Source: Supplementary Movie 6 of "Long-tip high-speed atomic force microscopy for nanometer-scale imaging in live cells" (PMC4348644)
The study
The authors attach a very long (~3 µm), thin carbon tip to a soft cantilever so that high-speed atomic force microscopy (AFM) can scan the surface of living mammalian cells, and test it on cell lines and cultured neurons, with and without drugs or ligands.

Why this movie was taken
It is the washout part of a drug experiment on a living COS-7 cell, over an area near the nucleus. The same area was filmed before and during dynasore (80 µg/mL), an inhibitor of dynamin; here the drug has been washed out for about 30 min. Cells were transfected with mEGFP only to position the tip; no fluorescence is shown. It is a single panel of surface topography, scanned in tapping mode at 32–34 °C; by the usual AFM convention, brighter means higher (no height scale is given). The printed clock runs from 0 to 564 s, about 6 s per frame. Scale bar 1 µm (field about 6 µm wide). White arrows were added by the authors; the caption does not explain them.

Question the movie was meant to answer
What does the cell surface do after dynasore is removed, where, and over what times?

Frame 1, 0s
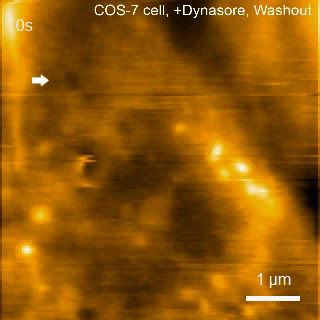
The upper membrane of a living COS-7 cell lies over its actin cortex, cytoskeletal bundles and organelles, and the AFM tip feels them together as one height map. This membrane normally takes up cargo continuously: clathrin coats or other machinery bend it inward, and the GTPase dynamin constricts and cuts the neck to release a vesicle. Dynasore blocks dynamin's GTPase activity, and in other work it stalls pits before scission; it also affects actin and cholesterol, so not every surface effect need come from dynamin. Its action is reversible, so after about 30 min of washout the question is whether pits again open and close, and how long each lasts.

At the start the surface is uneven. A broad ridge crosses the area obliquely, probably membrane raised by an underlying actin bundle, and carries several knobs roughly 0.2–0.4 µm across; similar knobs stand alone on the opposite side. These could be vesicles or organelles pressing up from below, or small protrusions. Wide, micrometre-scale hollows between them are too large to be single endocytic pits. A small, shallow depression beside the arrow, and a deeper one about 0.3 µm wide with a raised, streaky edge, are better candidates, but one frame cannot show whether either is internalising.

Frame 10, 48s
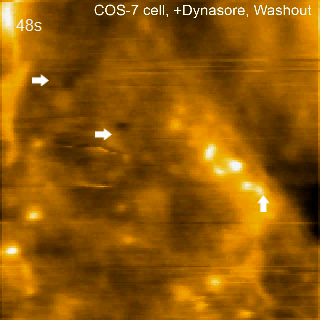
Small pits at different sites on this membrane follow different time courses, which is what ongoing endocytosis would look like if dynamin had recovered. The pit beside the first arrow, in a broad shallow hollow, stays open throughout, although its depth fluctuates. A second pit, midway between that hollow and the ridge, becomes distinct by about 12-18 s and is still deepening at 48 s. A third, at the lower edge of the area, closes first: it is deep at 0 s, shallower from 6 s and gone by 24 s. In COS-7 cells clathrin-coated pits last 40-330 s (PMC5953504), so these times fit, but height alone cannot separate scission from a pit that flattens back. At the newly marked site on the ridge I see no clear opening yet.

The deeper 0.3 µm hollow loses its sharp outline and becomes shallow between about 12 and 30 s, probably through membrane or cortex filling it; its streaky rim suggests loose membrane. One knob drifts roughly 0.15 µm relative to its neighbour, perhaps an organelle moving underneath; the shift shared by all knobs after 42 s is field drift or whole-cell movement.

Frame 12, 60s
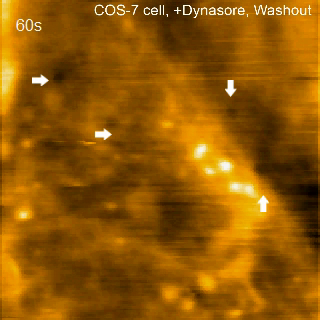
The membrane now lets one pit become shallower while another deepens, so turnover at separate sites looks increasingly plausible. The pit near the middle arrow, open for about 50 s, is deepest at 48 s and has lost roughly a quarter of its depth by 54-60 s, though a dimple remains. This could be the start of closure, with scission to follow, or partial flattening that releases no vesicle. Meanwhile the first pit, in the broader hollow, becomes darker and better defined, probably because its membrane is bending further inward. A small depression just beyond the ridge, about 0.17 µm wide and traceable since about 42 s, is newly marked, and a small gap opens between the knobs at the lower edge of the area by 54-60 s; both need to persist to count as pits.

The marked site on the ridge still shows no opening. Instead the end knob rises slightly and separates from its neighbour, perhaps a vesicle or organelle pressing up. All structures shift together by about 0.2 µm, which is drift rather than transport.

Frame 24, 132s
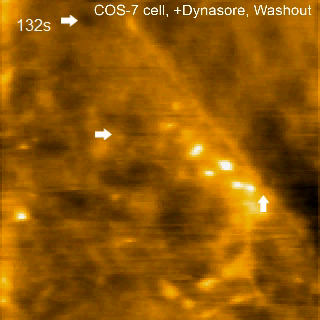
Several small pits now open and close on separate schedules, the pattern expected of continuing uptake, though height alone cannot show that vesicles are released. The pit in the upper hollow, open since the first scan, stays distinct to 126 s and is gone at 132 s, so it lasted at least about 125 s and vanished within one scan. The faint depression beyond the ridge has gone by 96 s, after under a minute. Near the area's upper edge another pit, traceable from about 80-90 s, is marked by 108 s.

The middle pit almost levels at 72-84 s, then is deep again at 90-108 s, about 0.1 µm from its first position, before weakening once more. It may have partly flattened and re-deepened, or a new pit may have formed at the same spot; other AFM work in COS-7 cells saw pits close and re-open within 13-113 nm (PMC5953504).

The cortex probably also remodels: a hollow about 1 µm wide develops below that site, too large for one pit, and a thin crest sharpens along the ridge, perhaps an actin bundle. The ridge knobs hardly move, and their marked site still shows no opening.

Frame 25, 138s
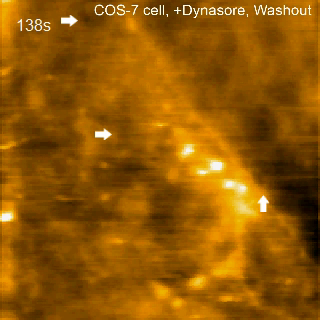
The ridge and its attached knobs hold together over these 6 s. The knobs shift about 0.16 µm in the same direction with almost unchanged spacing, so this is drift or movement of the whole cell, not transport of single vesicles. If the knobs are organelles, they are probably held in place by the shared cortex or by bundles underneath.

The roughly 1 µm hollow below the middle site looks shallower and less sharply bounded, as does the one beside the ridge. Cortex or membrane may be relaxing upward, but one noisy scan cannot establish this. At the middle site a shallow dimple remains, about 60% as deep as at 108 s, so its second opening may be ending but is not over; neither closure nor scission is shown.

Near the third arrow, a low raised patch beyond the paired knobs looks longer, but the arrow covered part of it before, so growth is uncertain. There is still no opening there.

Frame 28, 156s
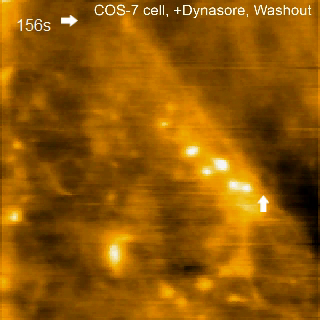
The cell surface now rises locally and quickly, the opposite of pit formation. In the low area away from the ridge, a small knob appears by 144 s about 0.5 µm from a faint raised streak. By 156 s it is among the highest points in the area, elongated and joined to the streak. Its peak shifts roughly 0.25 µm toward the streak while the ridge knobs stay nearly still, so drift does not explain it. An organelle, such as an endosome, lysosome or mitochondrion, is probably pressing the membrane up from below; local actin assembly pushing out a small fold is the main alternative. Height alone cannot decide, and nothing ties the rise to dynamin.

The middle site shows no clear dimple and is no longer marked from 144 s, supporting the end of its second opening. A dark, narrow gap sharpens beside the lower knobs at 150–156 s, possibly a new pit if it persists. The marked ridge site still shows no opening.

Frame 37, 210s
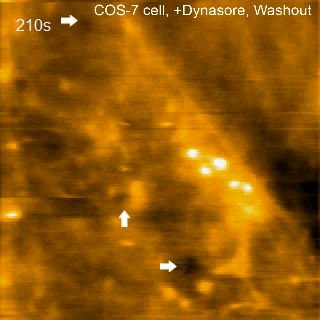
The membrane bulge proves transient. It peaks at 156-168 s, lengthens to about 1 µm toward the small knob near the newly marked dimple by 174 s while losing height, then sinks until only a short streak remains at 210 s. The ridge knobs stay put, so the cell surface itself is changing. A membrane fold raised by brief actin assembly and then relaxing fits this spreading well, better than a rigid, round organelle. An elongated organelle such as a mitochondrion, sinking back, is still possible.

Near the far end of that bulge, a broad, faint swelling becomes a compact raised patch from 174 s and persists, with a shallow dimple between it and the knob. AFM work in COS-7 cells linked an actin-dependent swelling beside a pit to its closure within about 30 s (PMC5953504), but here the dimple is still visible at 210 s.

The gap beside the lower knobs has lasted about 60 s and is now rounder, supporting a real invagination. Its outline of roughly 0.3-0.4 µm is at the upper end of the 0.15-0.4 µm apertures measured for clathrin-coated pits in COS-7 cells (PMC5953504), so one large coated pit is possible. The ridge site loses its mark without a visible opening.

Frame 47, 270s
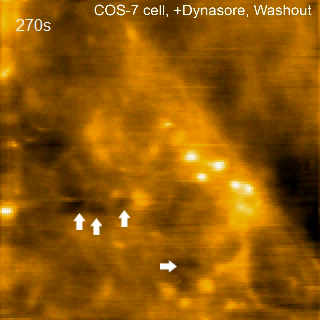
The membrane closes one pit outright while opening two others. The upper-edge pit, about 0.2 µm wide and open for roughly 150 s, is still round at 228 s after shifting about 0.25 µm from 210 s. It shrinks at 234 s, and at 240 s a small round bump stands in its place and stays to 270 s. AFM work in COS-7 cells described a swelling of similar size that caps a clathrin pit as it closes (PMC5953504). That would fit, although here the bump is seen only after the pit has gone, and height does not show scission.

Two small pits open about 0.4 µm apart in the low area beyond the marked dimple. The farther is already a rounded hollow by 216-222 s; the nearer is faint at 222 s and clear from 234 s. Both persist to 258 s, but the nearer is fainter at 270 s. Cortex left slack by the bulge may bend more easily, or they may share a coat-rich patch; both are guesses. Scan-line streaks beside the tall knob blur the farther pit's width.

The dimple beside the raised patch stays open through 270 s, so that swelling has not closed it. The gap beside the lower knobs stays deep to 258 s, then shallows after nearly two minutes.

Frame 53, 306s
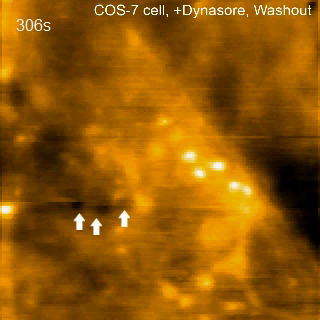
The membrane keeps the two neighbouring pits open while it loses the wider invagination near the lower knobs. That one shallows further and is no longer marked from 288 s, leaving only a faint depression. It may have ended by scission or by slow flattening from below; its gradual fading does not choose between them. The fading I noted at 270 s in the pit nearer the dimple was not a closure: it is distinct again by 276 s and still open at 306 s, over 80 s after it appeared. The dimple beside the raised patch remains visible to about 288 s, then becomes harder to separate from its surroundings, though the patch itself hardly grows.

The cortex also reshapes over larger distances. The raised rim above the pits sinks on its outer side as the adjoining low area broadens, while a rounded swelling about 0.5 µm wide builds beside the ridge from about 282–288 s. The ridge knobs stay nearly fixed, so local actin remodelling or organelles shifting underneath probably cause this, rather than whole-cell movement.

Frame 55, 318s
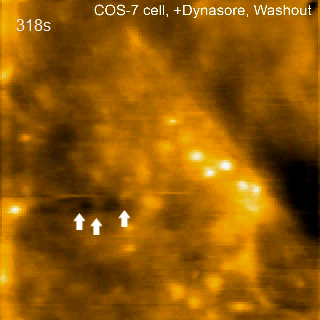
The membrane keeps its two neighbouring pits open, both now for about 95-100 s, so neither has completed a visible closure. They move with the surrounding knobs in a shared shift of roughly 0.15 µm, mostly after 312 s. That supports real depressions anchored in the cortex rather than scan streaks, though their widths remain uncertain. Their centres lie about 0.45-0.5 µm apart in these frames, about twice the width of each, which makes a single shared coat patch less likely.

The ridge reshapes locally: beyond the paired knobs, a faint bump rises and lengthens toward them over the three scans. An organelle pressing up or local actin assembly could do this. Next to it, the 0.5 µm swelling loses its rounded outline and blends into the ridge, probably as cortex or contents redistribute, while a shallow hollow beyond it becomes more distinct. These broader changes need not involve dynamin.

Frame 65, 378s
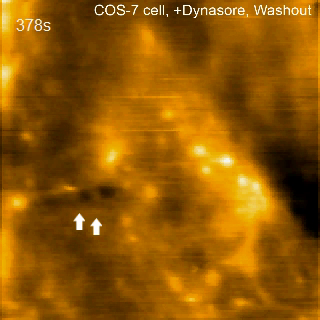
The cell raises a second abrupt bulge while its two neighbouring pits stay open. Part of a broad swelling gathers into a faint bump by about 360 s, then rises sharply between 372 and 378 s to an elongated peak about 0.4 µm long with a wider, sloping base. That slow gathering and fast rise recall the 144-156 s bulge, so such swellings recur on this surface. Local actin assembly lifting the membrane, or an organelle pressing up, could cause it. It lies roughly 0.7 µm from the nearest pit, so closure-linked swelling has little support here.

Both pits have now lasted about 155 s. The one nearer the former dimple looks wider and darker at 378 s, while its neighbour is slightly fainter than at 348 s; their depths fluctuate, so neither is clearly closing. In COS-7 cells depleted of dynamin 2, 54% of pits lasted over 100 s against 13% in controls (PMC5953504), so incompletely recovered dynamin could prolong these, but so could large or stable coats. The dimple beside the raised patch is no longer marked by 360 s.

Beyond the paired knobs, the bump I described merges into a broad raised patch, probably spreading cortex or contents.

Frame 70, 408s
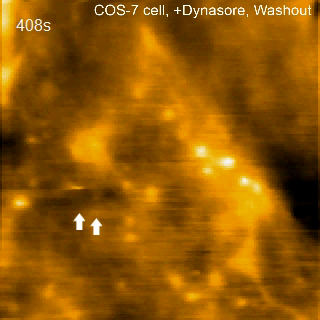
The second bulge spreads and travels across the cell surface rather than simply sinking. Its sharp peak survives to 384 s, then flattens by 390-396 s into a broad, angular plateau about 0.7 µm wide. Its outer edge advances roughly 0.55 µm away from the ridge in 30 s, while the ridge knobs stay almost still. Behind it, the membrane toward the ridge sinks into a hollow about 1 µm wide. This changing outline suggests an actin-driven swelling whose assembly front moves sideways, at about 20 nm/s, a plausible rate for actin assembly. A soft or elongated organelle sliding underneath remains possible.

The two neighbouring pits now part ways. The farther one loses about half its depth between 378 and 390 s and is hard to separate from the scan streak by 402-408 s, after about 165-185 s. The other narrows slightly at 402-408 s but keeps nearly its full depth, so after about 185 s it is clearly open. The bulge moves away as the farther pit fades, so it is unlikely to be closing it; scission and flattening both remain possible.

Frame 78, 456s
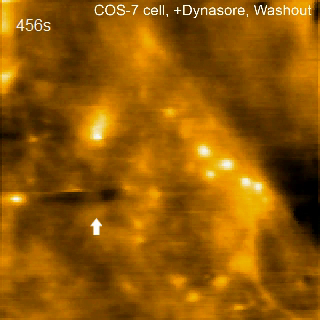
The membrane deepens its longest-lived pit further instead of closing it. The pit is darker and larger from about 420 s and compact and dark at 456 s, about 235 s after it appeared. Scan streaks in the same rows may exaggerate the final depth. Clathrin pits in COS-7 cells average about 80 s but range to 330 s (PMC5953504), so this one is exceptional without being out of range; a stable coat or delayed scission could explain it, and incomplete dynamin recovery is possible but untested. Its farther neighbour is no longer marked from 414 s, though the streak hides exactly when it ended. A small dimple marked from 420 s at the foot of the ridge's outer slope is clearest then, and has levelled by 450 s; the steep slope blurs its outline.

The bulge also reverses course. Its plateau regains a peak at 414 s, which sharpens by 426-432 s into a crest about 0.5 µm long, higher than the first peak, while its outer flank retreats and its base sinks by 450-456 s. My sideways-moving assembly front therefore does not hold as a sustained process: renewed local actin assembly, or an elongated organelle tilting or pressing upward, fits at least as well. The hollow behind it fills, probably as cortex relaxes or contents return.

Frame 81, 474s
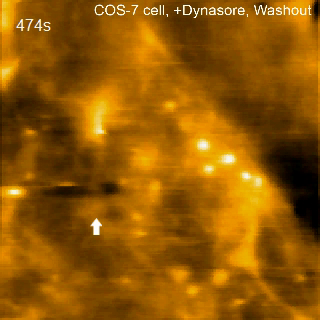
The cell keeps its long-lived pit open, now about 250 s after it appeared, while the nearby bulge begins to subside. The pit stays compact and shows no progress towards closure, so a stable coat or stalled scission still fits better than a typical rapid uptake cycle; depth readings in these scan rows remain uncertain. About 0.45 µm from it, a small dimple that is barely traceable at 456-468 s becomes distinct at 474 s, perhaps a new pit starting to invaginate.

The bulge's crest stays high and lengthens slightly to 462-468 s, then becomes narrower and lower at 474 s, with only its tip still sharply raised. Its actin support may be disassembling, or an elongated organelle may be sinking unevenly. About 0.9 µm from the pit, a faint swelling becomes a rounded patch roughly 0.5 µm wide, probably from local cortical remodelling or contents pressing up. The ridge knobs keep nearly the same spacing during a shared shift of about 0.1 µm, mostly drift.

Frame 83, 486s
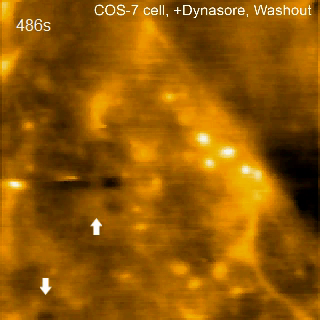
The cell lets its second bulge sink, mostly within 12 s. The high tip goes first and by 486 s only a low, curved crest about 0.7 µm long remains, while the ridge knobs keep their height. Loss of actin support, letting tension flatten the membrane, would explain this. An elongated organelle sinking or tilting downward could do the same. Either way, the bulge has lasted roughly 120 s, about twice as long as the first.

The long-lived pit stays open at about 265 s, with no sign that the sinking bulge affects it. The neighbouring dimple persists in all three scans at roughly half that pit's depth. It lies outside the streaked rows, which supports a genuine, shallow new invagination.

A pit is also marked at the area's lower edge from 480 s, but the shared shift of about 0.13 µm has probably brought it into view, so its opening time is unknown.

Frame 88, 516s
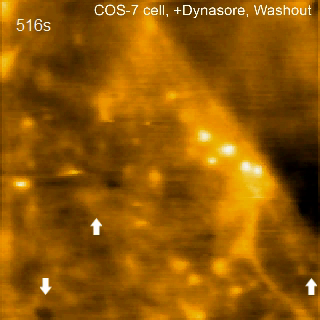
The membrane levels several small features while its longest-lived pit stays open. That pit, now about 295 s old, becomes smaller and shallower after 492 s. The dark streak in the same rows lightens too, so part of this may be a scan effect, and this pit's earlier fading has reversed. Coat loss, late scission or a further fluctuation could all fit.

The neighbouring dimple stays distinct to 498 s, about 25 s after it became clear and 40-50 s after it was first traceable, then is reduced to a trace by 504-516 s. So brief and shallow a course suggests an abortive invagination, though rapid uptake or passive cortical flexing is possible. The rounded patch near the long-lived pit also sinks into its surroundings by about 504 s, probably as cortex relaxes or contents move away. The bulge remnant shortens but remains as a low stub.

The lower-edge pit persists and comes further into view through slight drift. A pit beside a small knob near the opposite edge is marked from 504 s, but it had already been visible for about a minute, so the mark does not date its opening.

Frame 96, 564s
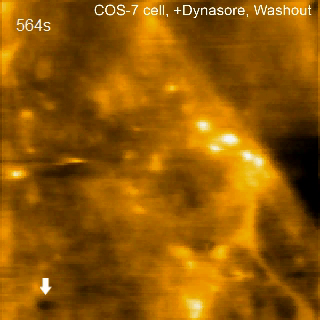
The cell finally levels its longest-lived pit. It shrinks through 522-534 s and cannot be distinguished by 540 s, about 310 s after it appeared, while the scan streak in nearby rows persists. It does not reopen by 564 s. Late scission would fit resumed dynamin activity, but the gradual loss fits flattening equally well. The opposite-edge pit also becomes shallow by 528 s and is gone by 546 s, whereas the lower-edge pit stays open for at least 84 s, to the end.

Two swellings suggest continued cortical remodelling or organelles pressing from below. A patch about 0.5 µm wide rises from about 520 s, more than 1 µm from the old pit, and has mostly sunk by 558 s. From about 540 s the membrane beyond and around the lower knobs rises into a broad plateau that by 564 s carries one of the highest peaks in the area. This is more than the shared 0.2 µm drift explains, because it starts before that drift. Meanwhile a hollow beside the ridge widens.

After washout this surface therefore remains dynamic, with pits lasting from under a minute to five minutes. Whether dynamin fully recovered remains unproven.

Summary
The COS-7 membrane rests on an actin cortex and organelles, and the AFM tip senses them together as height. Endocytic coats bend the membrane inward and dynamin cuts the neck. Dynasore blocks that cut reversibly in other work. About 30 min after washout, small pits opened and levelled on separate schedules. One at the lower edge closed by 24 s. One in the upper hollow, open from the start, was gone at 132 s. The middle pit opened at 12 s, nearly levelled at 72-84 s, deepened again and ended by 144 s. One near the upper edge lasted about 150 s and was replaced at 240 s by a small bump. Two pits opened in the low area at about 216-234 s: the farther faded from 384 s, while the nearer fluctuated in depth and disappeared by 540 s, after about 310 s. A pit near the lower edge was still open at 564 s. The surface also rose: one bulge peaked at 156-168 s and sank by 210 s; another rose at 378 s, spread, re-formed a crest (426-468 s) and sank by 486 s. The ridge knobs kept their order, moving mainly with shared drift.

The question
Mostly answered at the level of shape. After washout the membrane opens and levels pits at scattered sites, mostly in low areas away from the ridge, with visible lifetimes from under a minute to about five minutes. The companion movie gives the comparison: the authors mark about 34 sites in 10.6 min before the drug, most for about half a minute, and only two in 10.6 min of dynasore. Here they mark 13 in 9.5 min, many for over 90 s. If the unexplained marks show pits, turnover partly returned but pits last longer than before the drug. In dynamin-2-depleted COS-7 cells, lifetimes over 100 s also became commoner, though pits formed as often (PMC5953504). Incomplete dynamin recovery would fit the long lifetimes, but marks are the authors' choice, the areas do not overlap exactly, dynasore also acts on membrane cholesterol (PMC4396812), and height cannot distinguish scission from flattening.

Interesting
First, the cell repeatedly raises transient bulges, lasting about 60 and 120 s, and others rise at 520-558 s and from 540 s. They could be pulses of cortical actin or organelles pressing up. The bulges are clear (high confidence), but their cause is uncertain. AFM combined with LifeAct and organelle markers, with and without Arp2/3 inhibition, would test this.

Second, pits end in different ways. The upper-edge pit gave way to a bump of similar size within 12 s, resembling the actin-dependent capping described in COS-7 cells (PMC5953504), whereas the middle pit nearly levelled and re-deepened about 0.1 µm away, and the longest-lived one faded over 40 s or more. Some coats may close irreversibly while others are held at reversible stages, or hotspots may be reused. Confidence is moderate, given noise and streaks. Simultaneous clathrin, actin and dynamin-2 imaging, in untreated and washout cells, would separate these.

Third, the ridge knobs keep their order for 564 s while nearby membrane reshapes. Neighbouring spacings change by 0.1 µm or less, though the row stretches by about 0.2 µm towards 360-408 s and partly shortens again. They may be organelles or protrusions anchored to cortical bundles. Their persistence is clear, but their identity is a guess. Organelle dyes, electron microscopy of the same area, or mild actin disruption could identify them and test the anchoring.

